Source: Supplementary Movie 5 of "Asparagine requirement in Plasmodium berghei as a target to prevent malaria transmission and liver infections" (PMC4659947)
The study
The authors delete the parasite's asparagine synthetase gene (PbASKO), deplete asparagine in the mouse host with injected asparaginase, and examine the parasite's blood, mosquito and liver stages.

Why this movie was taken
It is part of a supplementation test. Mice infected with PbASKO received two doses of asparaginase (days 5 and 6) and intraperitoneal asparagine every 12 h. On day 8, tail blood was diluted in exflagellation medium, which is used to assay whether male gametocytes release motile flagellated gametes (exflagellation), and imaged live. Single panel, greyscale, unstained, no fluorescent marker; bright field on a Leica differential interference contrast microscope, 60x objective, 2 x 2 binning. The methods give 300 time points at 20 ms intervals, about 6 s in all. No clock or scale bar is visible in the frames supplied.

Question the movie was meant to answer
Under this treatment, is there or is there not exflagellation in the blood sample, and what movement, if any, is seen and where in the field?

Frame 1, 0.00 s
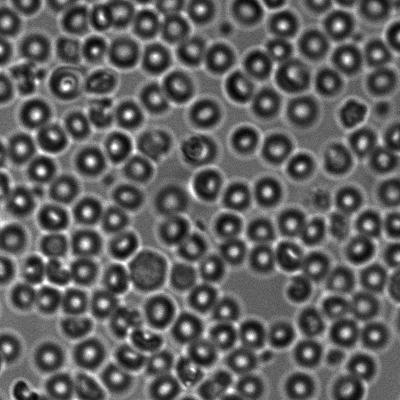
Mouse red cells and any *Plasmodium berghei* parasites among them are sitting in a medium that mimics cues of the mosquito gut. In *P. berghei*, cooling, higher pH and xanthurenic acid make a male gametocyte replicate its genome three times, build axonemes and leave its red cell within about 10-15 minutes, releasing up to eight flagellated gametes. Their beating typically tugs nearby red cells into jostling clusters, so exflagellation can be recognised without a stain. These parasites lack asparagine synthetase and so cannot make asparagine by that route, while asparaginase depletes the host's supply. The injected asparagine tests whether an outside source can support male gamete formation.

In this frame, most red cells are intact, smooth discs in a loose monolayer, separated by plasma-diluted medium. A minority have granular or structured interiors, or distorted outlines, and are probably infected cells, reticulocytes or damaged cells; one large, finely granular cell could be a leukocyte or a gametocyte. Small bodies between cells are probably platelets. Several irregular clusters of deformed cells are candidate exflagellation centres, but crowding could also produce them. I cannot make out an unambiguous free flagellum, and a still cannot show beating, so exflagellation remains undecided.

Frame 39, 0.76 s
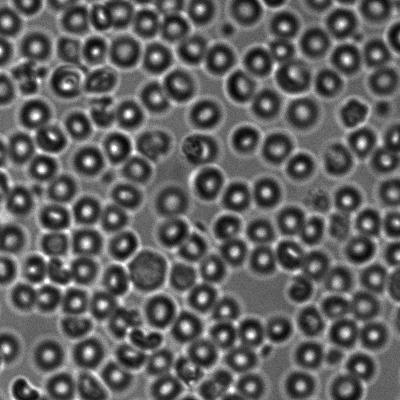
A granular body pressed against a red cell at the upper edge of the central gap is already churning. Its dark grains and curved bands rearrange every few hundredths of a second, while a bright crescent, the exposed part of the red cell, stays beside it. The body is a little smaller than a red cell, as an activated male gametocyte would be, and bending axonemes would stir its contents in this way. From about 0.3 s a faint dark process also flicks in and out of its free side, toward the neighbouring red cell. That could be a flagellum leaving the gametocyte, but it is too short and faint here to be sure, and a rocking platelet or granular cell could give part of this picture.

Most other red cells only jiggle in place, as expected from thermal motion and slight flow, and shift by a small fraction of their width. The bean-shaped cell in the crowded lower cluster is bent from the start and changes little, so it is probably just folded. A structured cell beyond it changes its internal contrast more slowly.

Flagella of *Plasmodium* male gametes beat several times per second, so 0.76 s should include several strokes. The central body is the best candidate for exflagellation, which is likely but not yet established.

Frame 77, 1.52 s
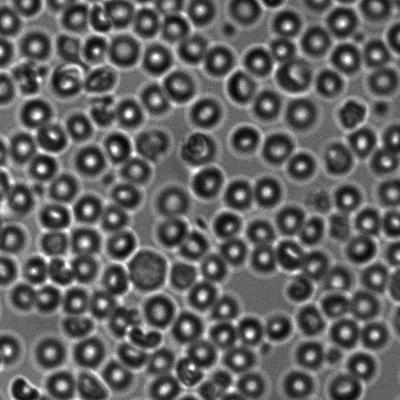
The granular body at the upper edge of the central gap now lurches as well as churns. Between about 1.14 and 1.26 s its contrast breaks up into curved bands, which spread across the cell and keep changing through 1.52 s. A reorganisation within about a tenth of a second is too fast for leukocyte crawling, and fits axonemes bending in an activated male gametocyte. The faint process is still there: it flicks beside the free side near 1.0 s, then moves round toward the open gap. It reads best as an attached flagellum, probably partly out of focus, although its full length is not yet visible.

The red cell just across the contact rocks at the same time, and jolts as the body lurches at about 1.2 s. The bright edge along its rim has swung from the side facing the gap toward the body. It keeps its position, so the push is weak, but it moves more than isolated red cells do. Force from the body is the likely cause.

In the lower cluster, the bean-shaped cell holds its form. The structured cell just beyond it changes its internal contrast and remains a second, weaker candidate.

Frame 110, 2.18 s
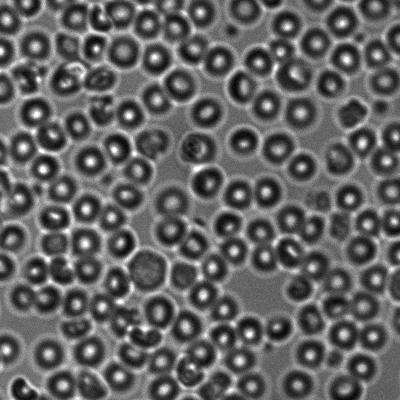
The granular body at the upper edge of the central gap is still churning. Its curved bands break up and re-form repeatedly, with the dark material gathered toward one side around 1.96 s. Motion that lasts this long and changes within 40-80 ms is hard to explain by a single roll or tilt. Short dark and bright streaks also flicker at the contact between this body and the red cell beside it, especially at about 1.6-1.9 s, and thin traces extend from there into the open gap. A flagellum beating in the cleft between the two cells would do this, although part of the flicker comes from the red cell itself rocking. Emerged, attached flagella now seem more likely than axonemes still enclosed in the gametocyte.

That adjoining red cell keeps rocking without being carried away. Elsewhere, the bean-shaped cell keeps its form and its neighbours only nudge one another, as expected of passive, packed red cells. The structured cell beyond it changes its contrast more slowly. The large granular cell keeps a still interior and smooth outline, which makes a resting leukocyte more likely than an activated male.

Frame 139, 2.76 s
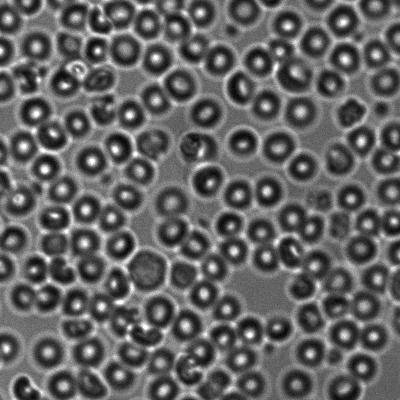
The granular body at the central gap now shows a beating flagellum. From about 2.2 s a thin dark thread runs from the body into the open gap, and it sweeps to and fro several times by 2.76 s. The body keeps churning at its base. A thread that repeatedly reverses while staying attached to a churning granular body is what an exflagellating male gametocyte looks like, so exflagellation is now well supported at this site. A platelet or a tilting red cell would not carry such a thread. The thread is visible mainly because it moves; in single frames it nearly disappears.

A second, different event takes place in the crowded cluster on the far side of the central gap from the lower cluster. A bright arc lying over the edge of one red cell curls gradually into a small loop wedged between that cell and its structured neighbour. The change is slow and one-way, without strokes, which contrasts with the flagellum at the first site. A vesicle, membrane fragment or small round cell sliding off the red cell is the likelier explanation, although a coiled gamete is not excluded.

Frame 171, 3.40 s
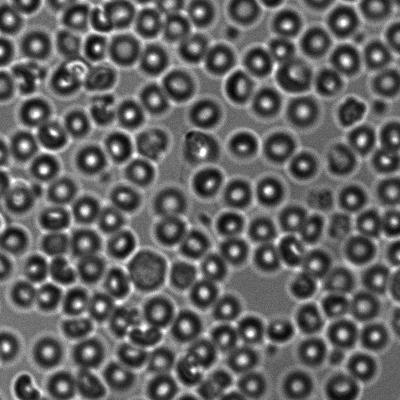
The male gametocyte at the upper edge of the central gap is exflagellating: its attached flagellum beats clearly in the open gap. The thread lashes out from the body toward the gap, bends back and lashes out again, with outward strokes near 2.8, 3.0 and 3.2 s, or about four to five per second. At about 3.2 s it bends sharply, and by 3.3 s it carries an S-shaped curve, as an actively bending axoneme would. Up to about one red-cell diameter of it is visible. In other *P. berghei* work, the fast beat of free-swimming male gametes is about five per second (PMC4150949), so this one beats at a normal-looking rate. Its base stays attached, so no gamete has been released.

The body at its base keeps churning. By 3.40 s its dark material is concentrated in one tapered corner, probably where pigment has collected. The red cell beside it is rocked rather than dragged.

At the second site, the bright loop persists between the same two cells without a stroke, so a vesicle or fragment is the more plausible reading. The structured cell in the lower cluster also changes its contrast, without a resolved flagellum.

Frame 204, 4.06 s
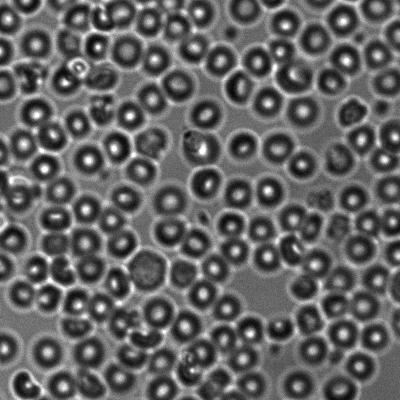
The flagellum of the central male gametocyte keeps beating, then moves out of the open gap. It is stretched out along the gap at 3.40-3.50 s, makes further strokes near 3.45 and 3.60 s, and by about 3.7 s lies against the rim of the red cell beside the gap, which rocks strongly at 3.7-3.8 s. A flagellum pushing on that cell would explain the timing, though contact itself is not resolved. After this the open gap is empty, and only traces near that rim remain through 4.06 s. The attachment is therefore shifting around the body, probably because the body is turning; nothing is seen to swim free.

The body itself still churns. A dark knob marks one end of it, and the bright patch of exposed red cell next to it changes from a compact spot to a wedge and back.

At the second site, the open loop closes into a small ring by about 3.72-3.84 s and then holds that form. This favours a vesicle or small round body over a beating flagellum. The lower-cluster structured cell also changes its internal contrast. Most other red cells keep their places.

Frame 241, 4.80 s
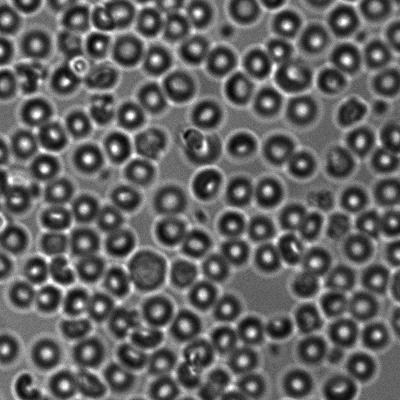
The body of the exflagellating gametocyte now moves outward over the rim of the red cell it lies against. Through about 4.30 s the granular material keeps shifting just inside the margin. By 4.44 s it bulges past the edge with its dark knob leading, and by 4.80 s it is a compact, dark-rimmed oval straddling the flattened margin. It is thus a separate body lying on the red cell, somewhat smaller than that cell, which is the size expected of a gametocyte that has already left its own host cell. The smooth red cell beneath it need not be infected.

The flagellum probably supplies the push. A thin, moving line now runs from the opposite side of the body toward the adjoining red cell, most clearly at about 4.6-4.8 s, so beating on one side may drive the body out on the other. Fine moving lines also appear beside the dark knob, perhaps a second flagellum, though the shifting edge of the body could produce them. No gamete breaks away.

The adjoining red cell still rocks but keeps its place. The ring at the second site keeps its shape and drifts only slightly. The structured cell in the lower cluster keeps changing its contrast without tugging its neighbours.

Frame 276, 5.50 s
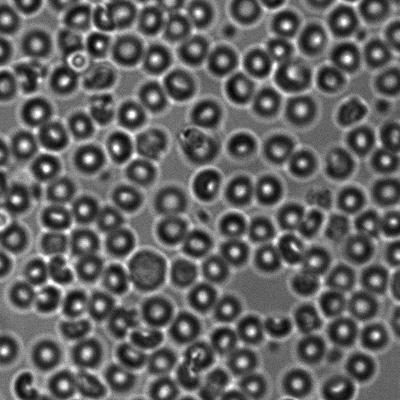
The gametocyte's body stops travelling outward and is rocked from side to side by what is still attached to it. Its dark knob stays at the outer rim throughout, while the granular material behind it keeps rearranging and the bright patch of exposed red cell breaks into smaller spots by 5.50 s. A thin thread is clear again on the side away from the knob. At 4.84-4.96 s it runs from the body toward the adjoining red cell and curves along it, and parts of it reappear at about 5.16-5.28 s. The flagellum is therefore still anchored and still bending, now in the narrow space between the two red cells, where it is harder to follow than it was in the open gap.

The gametocyte remains bound to its red cell and to its flagellum, so this is exflagellation in progress rather than completed gamete release. In other work, flagellar beating is needed to pull the new gametes away from the residual body (PMC2944832).

The ring at the second site keeps its form, and a red cell bordering the lower gap changes profile, probably by tilting. No neighbour is dragged out of position.

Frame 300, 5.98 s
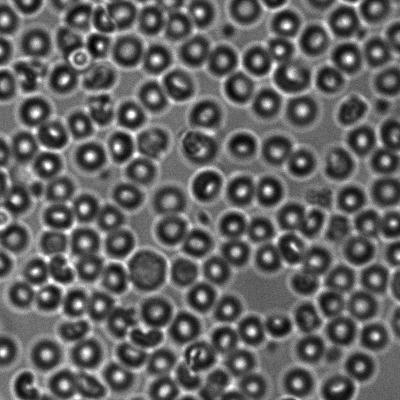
The gametocyte's body swings back inward over the red cell, reversing the outward bulge seen from about 4.4 s. Its dark knob still sits at the outer rim at 5.58 s, fades by about 5.66-5.74 s, and gives way to curved bands that are still changing at 5.98 s. As it turns, a thread ending in a dark spot juts from the opposite side at about 5.68-5.76 s. A flagellum that is still attached and still bending would reverse the body in this way; drift would not.

The movement at this one site has continued, with pauses shorter than a second, since the first frames. The flagellum has appeared in turn on the free side, in the open gap and between the two red cells, so either the body turns or more than one flagellum is attached. The ring at the second site persists, and the lower-cluster structured cell rearranges again, but neither shows strokes.

Over about 6 s, the blood sample does contain an exflagellating male gametocyte, at the upper edge of the central gap. No gamete is seen to swim free. This field alone cannot credit asparagine, which needs comparison with mice given asparaginase only.

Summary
In *P. berghei*, an activated male gametocyte builds axonemes within minutes and sheds flagellated gametes by beating them free. Here most red cells only jiggled for about 6 s, typically shifting by about a tenth of their diameter, so strong flow is unlikely. At the upper edge of the central gap, a granular body, somewhat smaller than a red cell, churned from the first frames. A thin process flicked from its free side from about 0.3 s. From about 2.2 to 3.8 s an attached flagellum lashed to and fro in the open gap, about four to five times per second. It then lay between the body's red cell and its neighbour (clear at 4.84-4.96 s). The body bulged over the rim at 4.4-4.8 s and swung back by 5.98 s.

Two other sites changed more slowly, without strokes. In the upper cluster, a bright arc over a red cell curled into a ring and drifted about a third of a red-cell diameter. In the lower cluster, structured contrast spread from one red cell to its neighbour.

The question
Yes, there is exflagellation. It takes place at one site, the upper edge of the central gap, where a male gametocyte lies against a red cell with at least one beating, attached flagellum. The strongest evidence is the thread at 2.7-3.7 s, which reverses repeatedly, bends into an S and stays attached. No free gamete is seen, and the number of flagella cannot be counted.

In the paper's other movies, untreated wild-type and PbASKO blood also show a wriggling round body with fine flagella, while I found none in the field from PbASKO given asparaginase alone. This supports rescue by injected asparagine. However, each movie is one field, and the asparaginase-only mice had three doses, against two here, so the milder depletion could contribute. Counts over many fields at matched doses would settle it.

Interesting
1. The flagellum beats at a normal-looking rate: free-swimming gametes in other work have a fast beat of about 5 per second (PMC4150949). Asparagine supply may therefore matter for making male gametes rather than for powering them, since that study attributes the beat's energy to glycolysis. Confidence in the rate is good; the inference is a guess. Gametocyte number, DNA replication and beat rate could be scored separately with and without asparagine.

2. The body moves less than those in the untreated movies, about a quarter as far per tenth of a second as the wild-type one. It rocks the adjoining red cell without dragging it, whereas one red cell near the wild-type body moves by most of its diameter. Crowding and contact with a red cell probably explain this, but weaker or fewer flagella are possible. Many centres would have to be compared at equal cell density.

3. The upper-cluster ring, and a similar ring at the field's margin by 3.40 s, keep a round form and never beat, so vesicles or small round bodies sliding off red cells are likelier than coiled gametes. The lower-cluster structure is less certain; a gamete creeping between two red cells is possible. Tubulin and DNA staining after fixation would separate these.

